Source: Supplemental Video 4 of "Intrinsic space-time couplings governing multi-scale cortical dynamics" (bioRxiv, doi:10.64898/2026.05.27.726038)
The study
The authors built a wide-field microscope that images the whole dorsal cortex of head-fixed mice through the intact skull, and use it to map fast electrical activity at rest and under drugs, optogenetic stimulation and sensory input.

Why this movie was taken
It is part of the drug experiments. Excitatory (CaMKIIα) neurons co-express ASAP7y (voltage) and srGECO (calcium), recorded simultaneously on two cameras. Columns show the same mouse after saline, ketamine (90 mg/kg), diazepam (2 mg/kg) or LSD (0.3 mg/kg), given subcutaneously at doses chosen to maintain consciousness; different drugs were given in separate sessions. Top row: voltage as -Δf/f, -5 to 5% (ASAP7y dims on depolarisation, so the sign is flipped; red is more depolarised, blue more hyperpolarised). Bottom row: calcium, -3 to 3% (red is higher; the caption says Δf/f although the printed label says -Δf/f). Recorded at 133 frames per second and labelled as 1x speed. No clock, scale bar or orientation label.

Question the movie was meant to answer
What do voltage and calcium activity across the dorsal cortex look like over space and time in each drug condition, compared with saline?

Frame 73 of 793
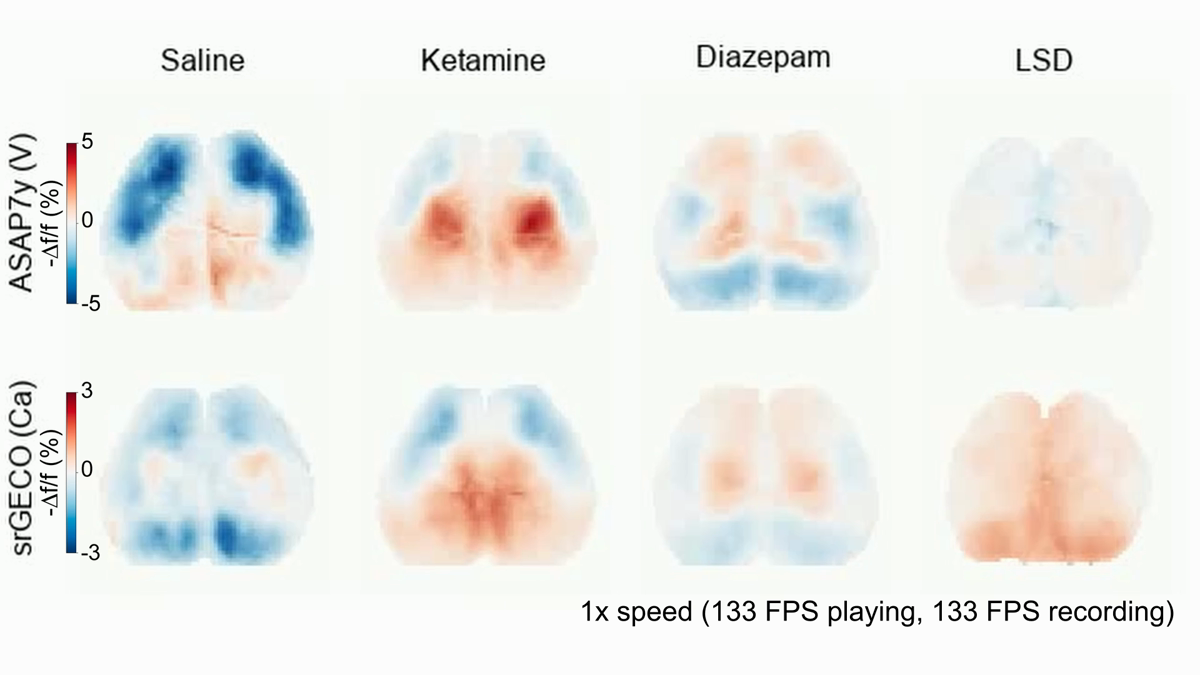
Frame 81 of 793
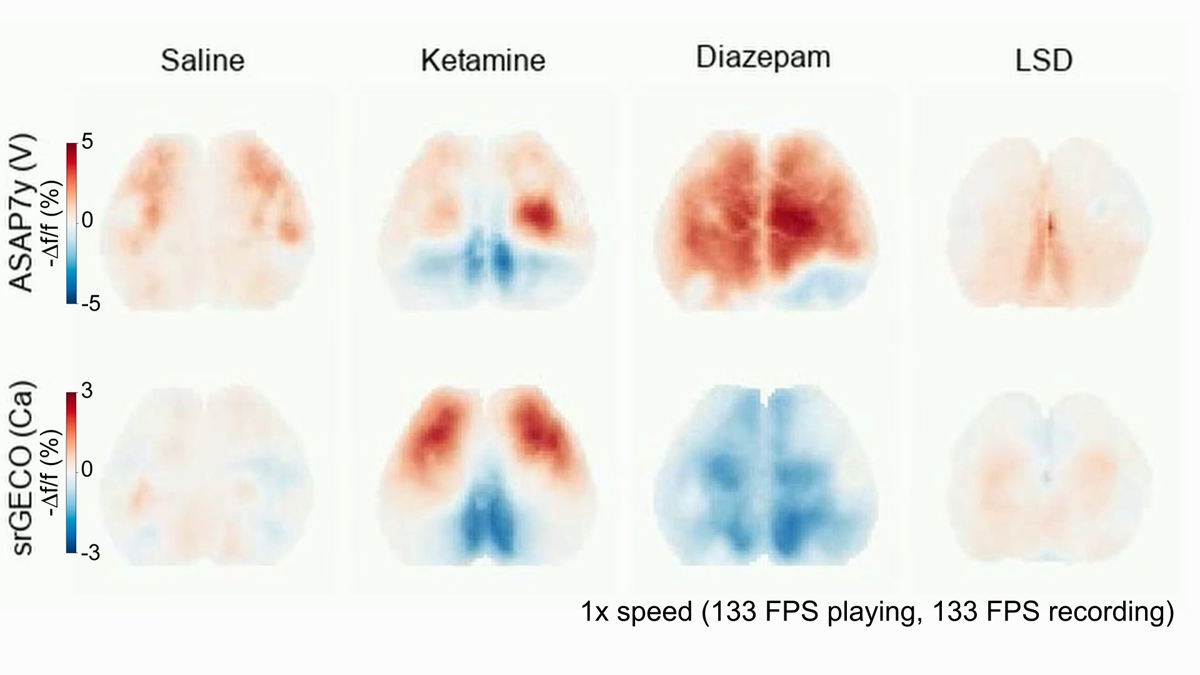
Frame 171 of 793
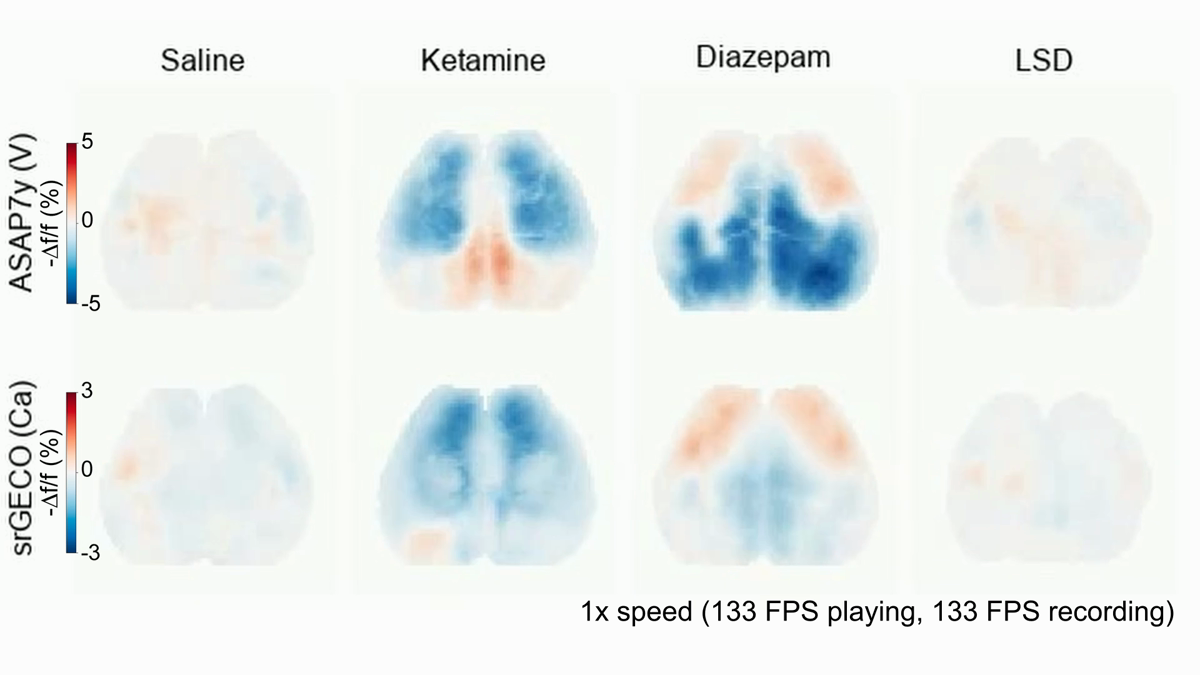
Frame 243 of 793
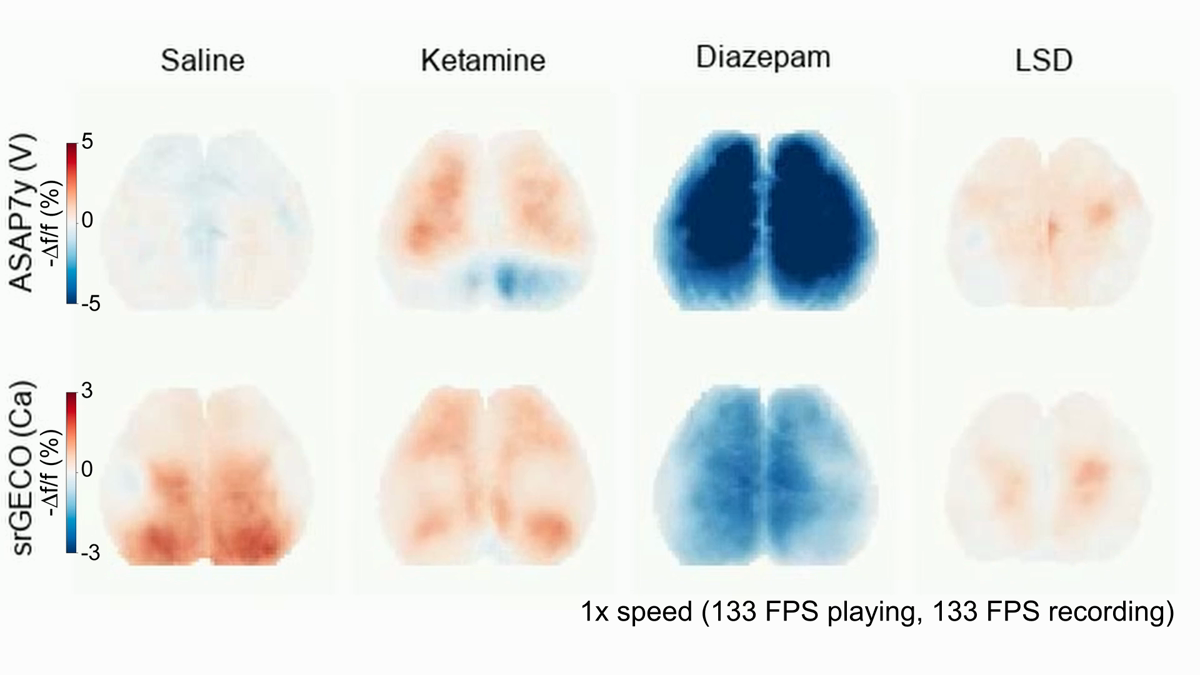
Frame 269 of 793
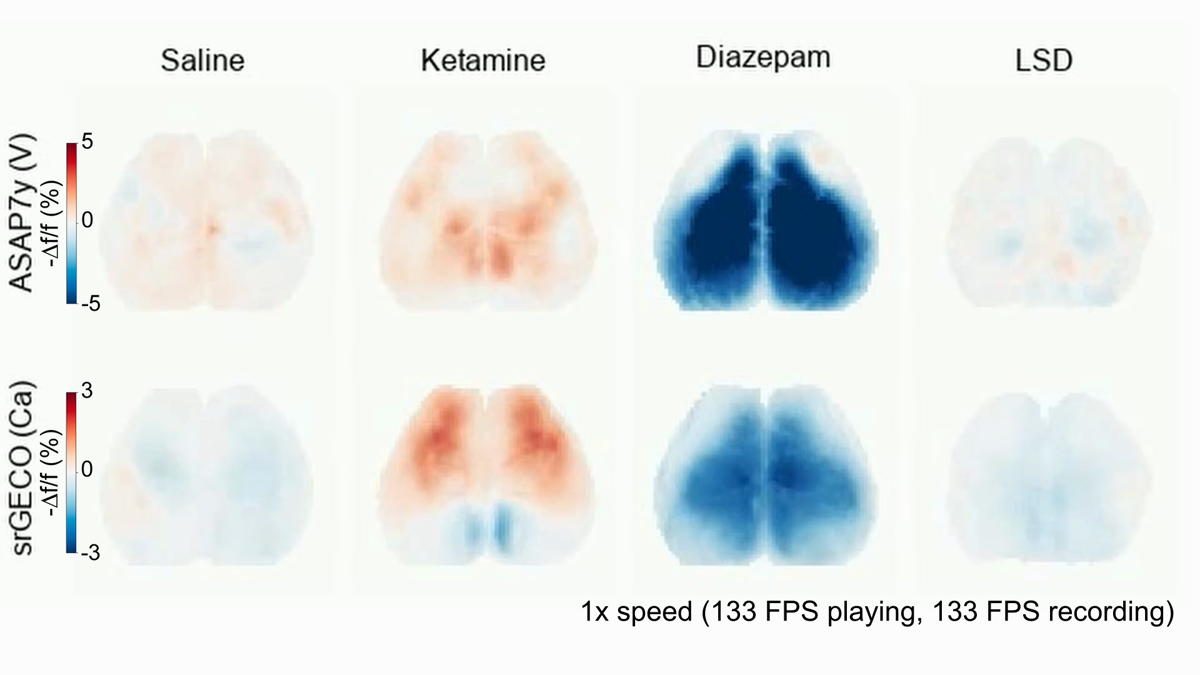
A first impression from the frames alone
The same paired central module separates from the rest of cortex under every condition, with either polarity. Seen: compact mirrored foci at about the same site appear as isolated depolarisation (ketamine 73, 607; diazepam 175, 355, 690), isolated hyperpolarisation (ketamine 155; diazepam 196), a late-recovering hole in an up state (diazepam 340, 535), an active centre against hyperpolarised posterior cortex (saline 361) and calcium foci (LSD 381, 513). In diazepam 690 the voltage and calcium patterns match as a centre with an opposite surround. Inference: a fixed local circuit, perhaps one thalamocortical territory, may have its own cycle that each drug couples to the sheet differently. The notes treat the foci drug by drug and do not propose one shared module.

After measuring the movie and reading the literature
The paired central spots are a named network
Matching spots in the left and right centre of the mouse cortex do brighten and darken apart from their surroundings with or without drugs, but they resemble one of five building blocks the paper already names, and other cortical sites do the same.

What cannot be tested comes first. The file has no sensory map, no atlas overlay, no inert-fluorophore control and no full-rate timing, so cause and mechanism are open. The drug columns show one mouse, one clip per condition.

What is seen: paired spots in the middle of each hemisphere, more depolarised or more hyperpolarised than the cortex around them. Of the 12 instances cited, 8 fall within 4 pixels of one site whichever their sign, 1 is borderline and 3 are elsewhere or weak: diazepam 535, saline 361 and LSD calcium 381. LSD voltage has no discrete peak at the medial site.

Over 361 decoded frames the central zone holds 15-32% of strong local extrema in about 10% of the area, in all 16 panel-by-sign tests, against 10-12% in phase-randomised images. Same-sign left and right foci coincide about two to four times more often than independence predicts in voltage. Both signs also appear in 2 of 2 undrugged movies measured. The foci and their two polarities therefore do not need a drug.

The single fixed module is only partly supported. A simple factorisation gives a paired central component in 4 of 4 voltage sessions, judged by eye, but its peak moves. Focus seed maps agree between voltage sessions at r = 0.88, less than four control sites (0.90-0.96), and ketamine calcium is a poor match. So this site is not singled out. The 'own cycle' idea has little support: the focus follows the rest of cortex best at zero lag in 4 of 4 sessions. Two results lean the other way, weaker coupling in saline (0.54) and a lopsided, later lag curve in ketamine; travelling waves would also give the latter.

The paper names the likely module. Its undrugged factorisation yields a Medial Somatomotor element made of paired central foci (Fig. 2h), found again in voltage, calcium and subthreshold voltage (Fig. 3g) and under optogenetic stimulation (Fig. 5d). Its drug figures show central foci and holes in ketamine waves (ED Fig. 6d) and in diazepam events (ED Fig. 7d), without naming them as this element. I matched the maps by eye.

The nearest independent papers I opened, both by keyword passages, report limb-cortex voltage motifs across anaesthesia and quiet wakefulness (PMC7026117) and wave motifs conserved over anaesthetic depth (PMC5401891). What is left as new is a per-drug map of the element.

Verdict: most likely (about 85%) a correct sighting of a named element. A drug-driven shift within it is possible, but the undrugged movies peak at the same medial site as ketamine and diazepam, so I give it 5%.

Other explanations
1. An autonomous module with its own cycle, coupled differently by each drug: about 10%. For: foci are sometimes opposite to surround; coupling to the rest is weaker in saline (r = 0.54) than in ketamine (0.77), diazepam (0.81) or LSD (0.70); in ketamine the lag curve is lopsided (0.51 one kept frame late, 0.27 early). Against: the peak is at zero lag in 4 of 4 sessions and other sites couple comparably, though their r is inflated because they lie within the reference region. The needed test, full-rate phase, cannot be run on this file.
2. Snapshots of travelling waves or staggered recovery crossing parcels: likely contributes, about 70%, compatible with the best explanation. For: paired central foci or holes in published ketamine waves and diazepam events; the late lean in ketamine.
3. Vascular, motion or bleed-through artefact: under 5%. For: no inert control; the paper concedes likely haemodynamics at the LSD midline. Against: bilateral, both signs, two cameras, brief, and evoked by stimulation.
4. Chance symmetry of smooth fields: location rejected by phase-randomised fields. Bilateral coincidence is expected anyway, since homotopic correlation is high everywhere (Fig. 2a).
5. One thalamocortical territory: cannot be tested here.

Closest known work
Nearest is the source preprint (opened): same paired element, named and stimulated. Left over: a per-drug map of it.
PMC7026117 (opened, keyword passages): voltage-dye spontaneous motifs matching forelimb and hindlimb templates, their frequency correlated between anaesthesia and quiet wakefulness. Same: discrete limb-cortex foci across states. Differs: stress and isoflurane; template matches are depolarising; none of these drugs.
PMC5401891 (opened, keyword passages): GEVI wave motifs conserved across barbiturate depth, prevalence changing. Same: conserved spatial repertoire. Differs: global waves, one drug class.
PMC7179949 (abstract opening only): region-based widefield decomposition; method neighbour.
PMC5328594 (abstract opening only): cortical motifs linked to single cortical or subcortical neurons; relevant to the thalamic idea.
Kochalka et al., cited by the paper for the same elements, was not read.

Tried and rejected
Left-right averaging forced false midline extrema, so counts were repeated with hemispheres separate and the midline excluded. A standard RdBu map fitted poorly (mean colour distance about 15) and was replaced by the printed bar (7-11). Frames before 73 are static and were dropped. Lag analysis is limited by the kept-frame step, whose duration in ms was not established. Diazepam troughs saturate near -5%, so their depth is not interpretable. Searches for drug-specific limb-cortex foci returned nothing closer. Not run: overlay on the authors' MS mask, bootstrap of focus position, a null for seed-map agreement, measurement of Video 5.

